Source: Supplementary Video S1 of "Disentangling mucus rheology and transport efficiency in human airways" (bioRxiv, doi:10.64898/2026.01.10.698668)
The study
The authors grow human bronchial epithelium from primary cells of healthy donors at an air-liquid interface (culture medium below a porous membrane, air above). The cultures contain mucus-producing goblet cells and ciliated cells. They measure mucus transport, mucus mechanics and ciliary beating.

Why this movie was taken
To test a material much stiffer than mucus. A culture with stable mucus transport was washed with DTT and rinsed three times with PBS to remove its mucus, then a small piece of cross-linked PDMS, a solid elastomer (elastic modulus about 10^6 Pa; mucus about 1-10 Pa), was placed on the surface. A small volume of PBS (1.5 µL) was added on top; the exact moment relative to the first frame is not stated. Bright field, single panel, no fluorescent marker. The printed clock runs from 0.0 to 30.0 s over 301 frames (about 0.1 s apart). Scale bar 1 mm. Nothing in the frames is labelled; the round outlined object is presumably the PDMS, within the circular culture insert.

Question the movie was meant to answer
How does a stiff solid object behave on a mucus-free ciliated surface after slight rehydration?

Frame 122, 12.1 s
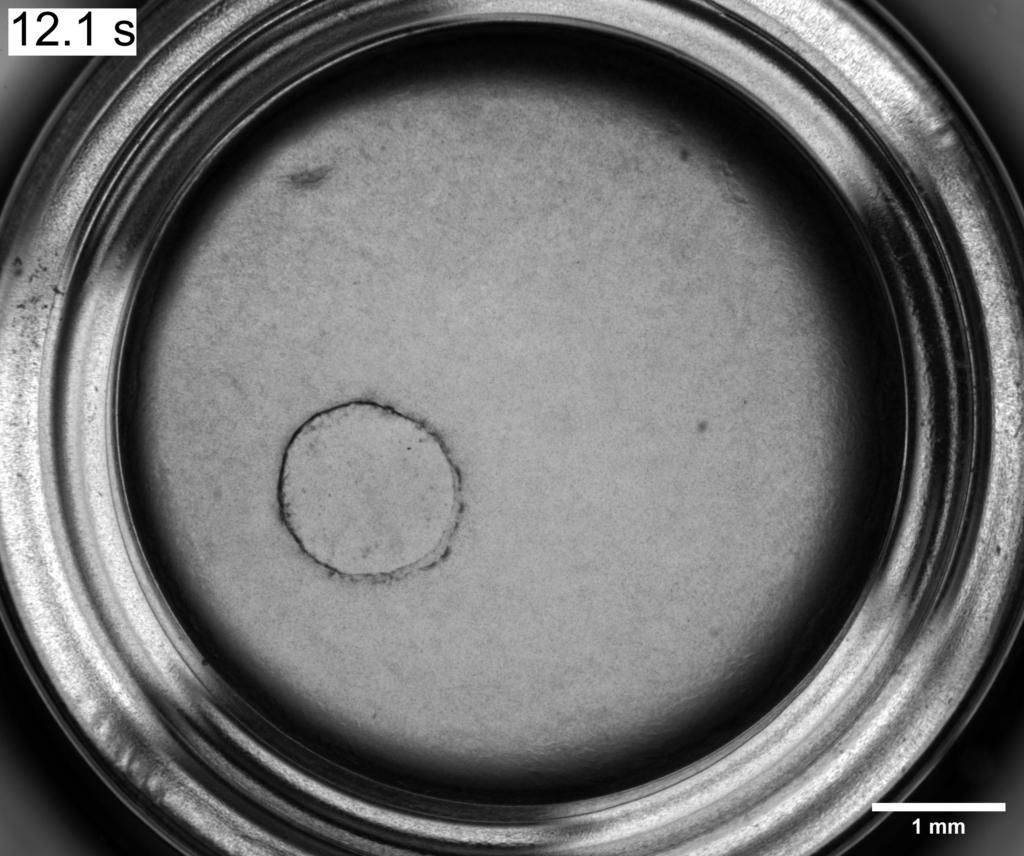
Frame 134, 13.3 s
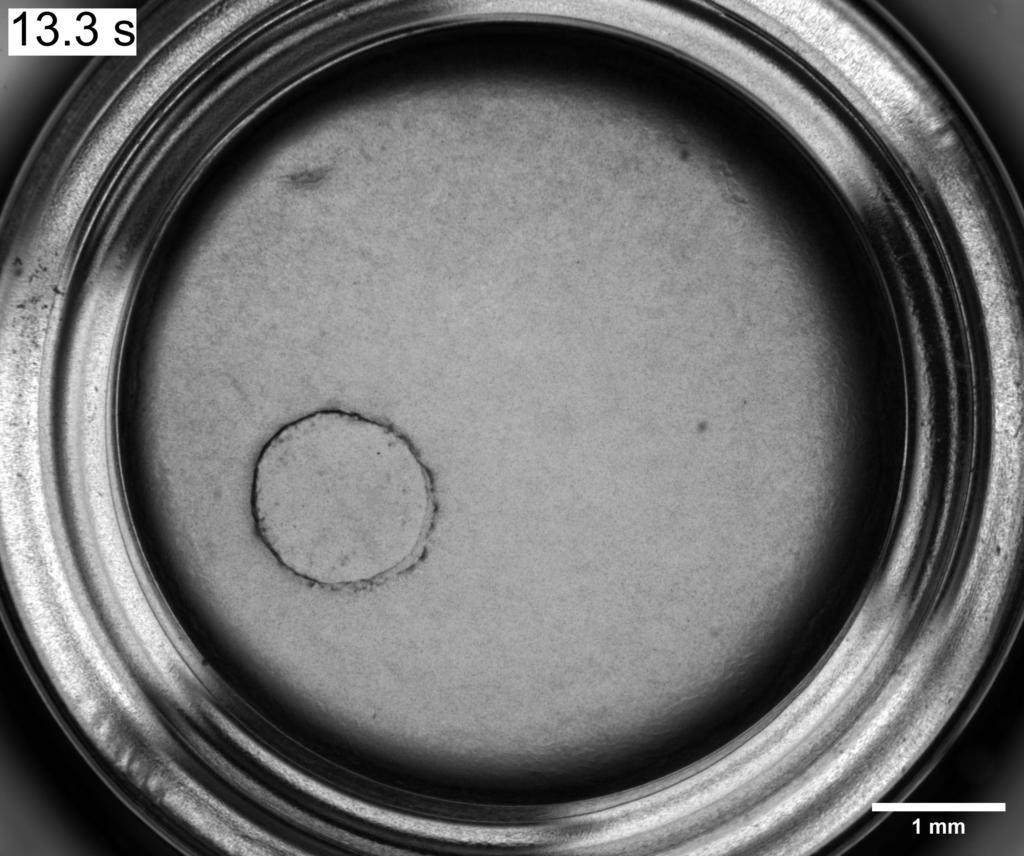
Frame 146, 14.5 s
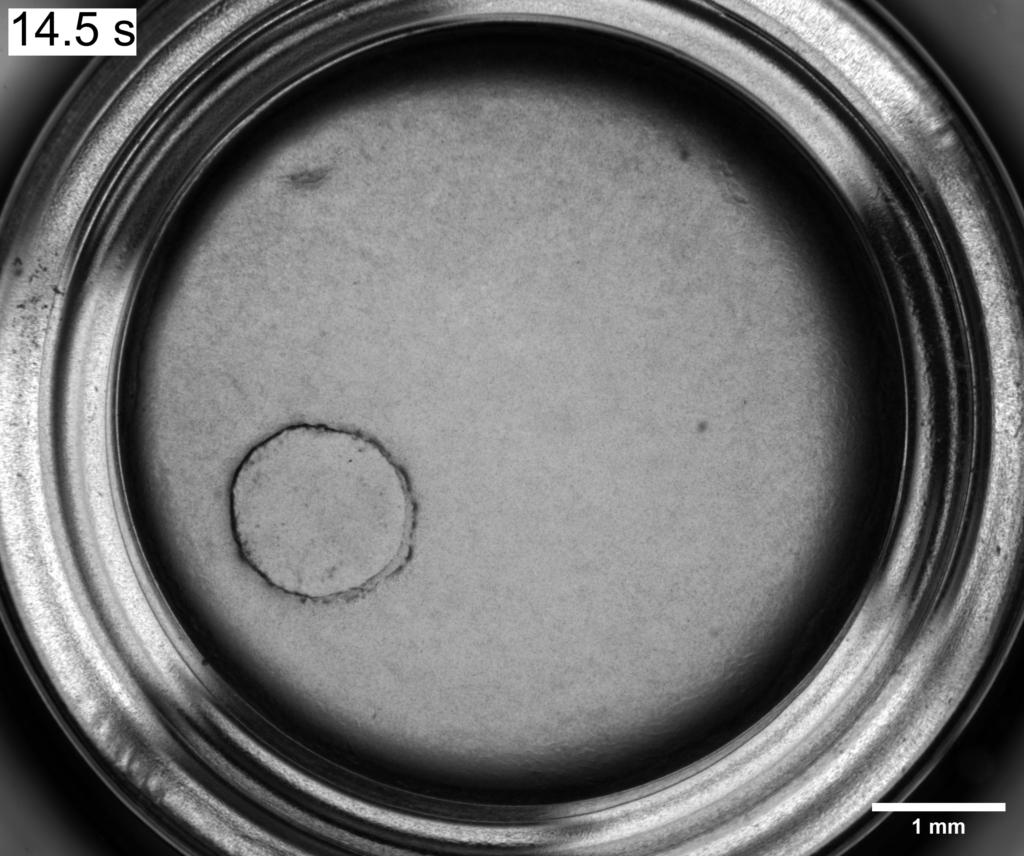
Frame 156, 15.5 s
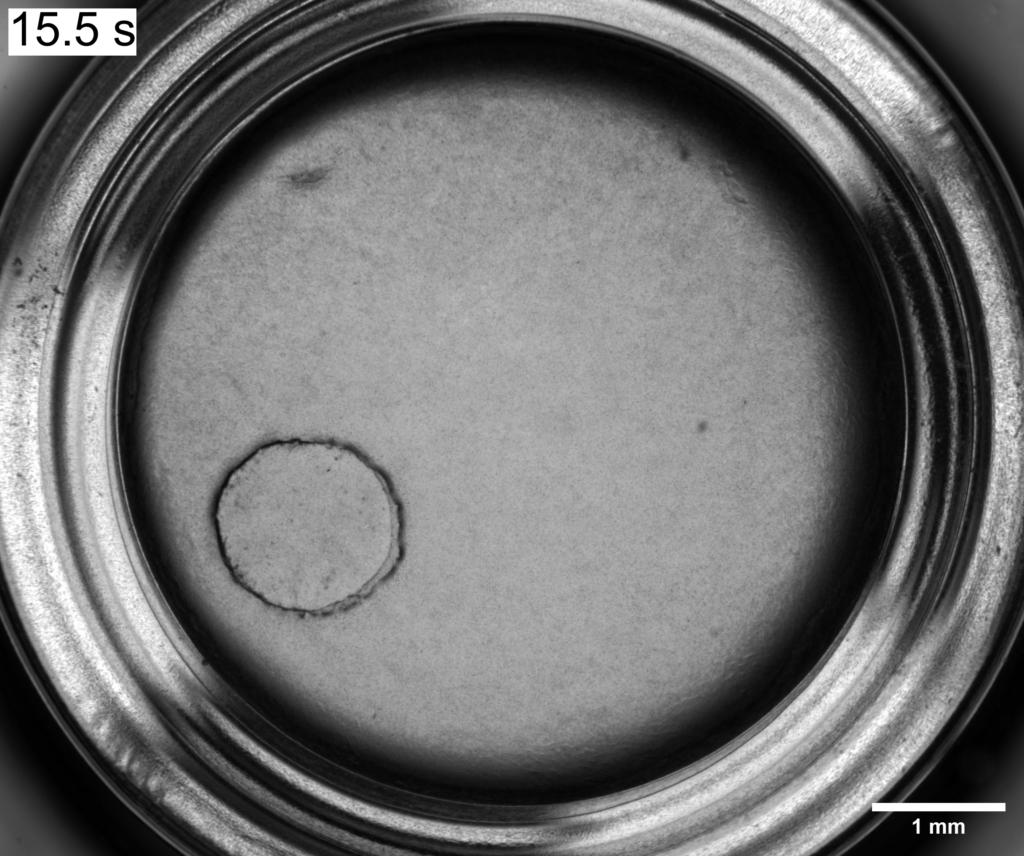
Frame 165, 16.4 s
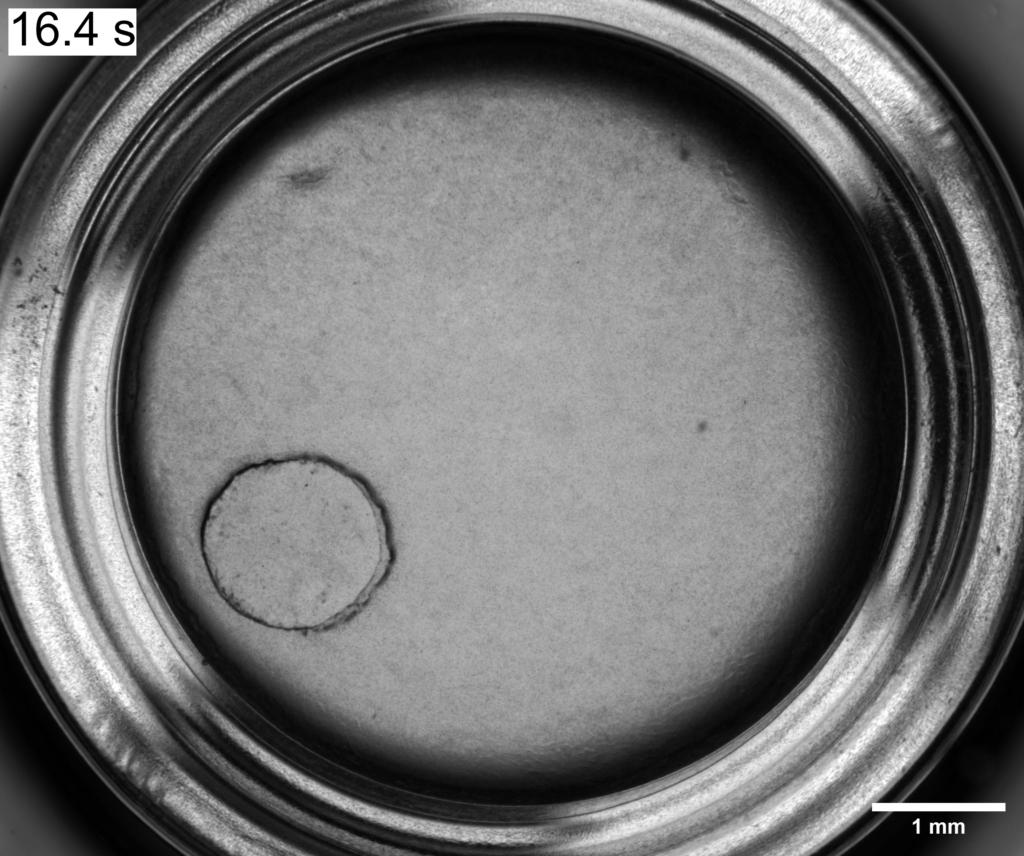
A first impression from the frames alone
The disc's dark rim switches sides as it nears the wall, possibly showing a tilt or a change in the liquid film. Seen: up to about 12 s the sharp dark outline lies mainly on the flank leading toward the wall. It stays there although the disc has turned by about 50-60°, so it is not simply a mark fixed to the PDMS. The trailing flank shows a diffuse, granular fringe. Between about 13 and 18 s the trailing and inner flank becomes a thick, sharp dark crescent with a second line inside it, while the wall-facing edge thins. The crescent narrows again after about 24 s. Established: in bright field, a sloping liquid surface or tilted face bends light out of the objective and looks dark. Inference: the disc may tilt or rise on the wall meniscus, or its own meniscus becomes lopsided. Either would change the gap to the cilia, and so the ciliary grip, just when speed and spin change. The notes use the wall meniscus but not this direct optical cue on the disc.

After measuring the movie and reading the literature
Liquid rim changes as disc nears the wall
In one movie, a rubber disc carried over beating airway cilia has a lopsided outline that turns with it, but in about two seconds near the dish wall a dark band fills in along its far edge while its near edge pales, most simply because the water around it joins the water at the wall; no water depth was measured.

This is one disc, one approach, one movie. Liquid depth, side profile and local flow could not be measured, so the cause below is inferred.

The movie shows a PDMS disc, about 1.3 mm across, carried over mucus-free airway epithelium to the insert wall. The first reader saw its dark outline change sides and suspected a tilt or a liquid change.

I registered the disc by its own specks (correlation above 0.93) and unwrapped the rim in disc and insert coordinates. Most of the asymmetry is permanent: over frames 1-120, while the disc turned 64.5 degrees, a pattern fixed to the PDMS explained 97-98% of rim darkness and an insert-fixed pattern 66-70%. The statement that the dark side is not fixed to the PDMS is wrong; the early change of side is the disc turning.

On top of this is one real event. Between frames 145 and 169 the pale flank, now facing away from the wall, fills with a continuous dark band, its minimum going from 0.78 of interior brightness at mid-insert to 0.43. The wall-facing rim darkens until about frame 150, then pales. Inward speed rises 33%, from 18.2 to 24.1 px/s. The band later fades while the disc stays at the wall.

Illumination does not explain the far band: where that rim lay, static tissue contrast stayed at 1.61-1.75%. It probably adds to the gradual darkening. Tilt is weakly supported: specks contract toward the wall by under 1%, but expand along it as much, and a similar value occurs at the start; line spacing hardly changes. A tilt below about 8 degrees is not excluded.

The simplest inference is that the disc's meniscus merges with the wall's, flattening near and steepening far. A curved meniscus looks dark in bright field (PMC9317764). A capillary pull is possible (PMC8004620) but untested. Only one of six speed peaks follows a rim change, and no drifting debris was found to show the local ciliary flow. The wall band also shifts a few pixels far from the disc, which weakens that support.

The paper says only that the piece eventually adhered to the edge. Fig. 1D shows the thick far arc without comment, and the supplement adds nothing on it. The main claim is untouched, since the disc crossed the open surface at about 0.18 mm/s well before. The use is a caution about the last seconds before contact. Side-view film depth, or the same approach with arrested cilia, would decide.

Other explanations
1. Disc tilt as main cause, 0.15. FOR: specks show wall-normal contraction relative to tangential, about zero at frames 71-146 but -0.5% at 157-178 and -0.9% at 187-214; at face value 6-8 deg. Injected tilts of 5 deg or more were recovered. AGAINST: the tangential axis expands by a similar amount, which a tilt does not do; frames 3-30 show -0.5 to -0.7% without such a crescent; the axis is nearly the same in the disc frame, so flexing or distortion is as likely; line spacing is almost constant. Tilt well above 8 deg is excluded, a smaller one is not.
2. Illumination only (wall cutting the light cone), 0.1 as main cause; it probably adds to the gradual darkening. FOR: static tissue contrast rises from 1.9% at mid-insert to 3-4.5% near the wall; disc specks rise from 2.6 to 3.4 grey levels. AGAINST: at the exact places occupied by the away rim, static contrast stays 1.61-1.75% while its width goes from 2.4 to 6.2 and back to 4.0; the nearer rim pales while the farther darkens.
3. Rotation of a permanently asymmetric rim: accounts for the apparent side-switch up to about frame 120, but not for the later change at a fixed material point.
4. For the speed-up alone: local ciliary flow, not excluded and about as likely as, or likelier than, a capillary pull (untested).
5. Spliced frames or compression, below 0.02: frame differences are smooth (1.4-2.0 grey levels).

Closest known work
Nearest: PMC9317764 (passages opened): the dark annulus of a drop in bright field comes from refraction at its curved meniscus. Same optics; differs in static drops, no cilia, no moving solid.
PMC8004620 (passages opened): Cheerios effect between a floating object and a wall, sign set by the slopes at each. Same proposed force; differs in a sphere on deep dielectric liquid.
PMC10082838 (passages opened): well meniscus deflects light toward the edge. Same illumination confound.
PMC5799192 and PMC7242329 (not opened): mucus swirls and ciliary organisation in bronchial cultures; the abstract openings mention no solid disc.
No paper on a solid disc carried by cilia meeting a wall meniscus was found in six searches. What is left as new is only the setting: the rim cue on a cilia-driven solid, seen once.

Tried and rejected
Circle-fit tracking and forward-only speck tracking gave wrong early poses; replaced by background-subtracted two-way registration. A 75th-percentile background is biased near the wall by the disc, so wall-facing numbers were redone with a local dip. The wall-band finder is fooled by the disc at azimuth about 140-170 deg; those values were ignored. Wall gap as the only cause: rejected, at the same centre-to-band distance (150 px) mean rim width is 3.4 at frame 1 and about 4.9 near frame 149. A trailing-side effect set by direction of motion: rejected, after frame 190 the direction turns but the band stays on the far-from-wall flank. Speck strain as proof of tilt: not accepted. Measuring local flow from drifting debris: nothing to measure in 8 of 8 windows, with planted specks recovered at 3, 6 and 10 grey levels and the disc itself recovered. A general rim-speed link: rejected, 1 of 6 speed peaks.

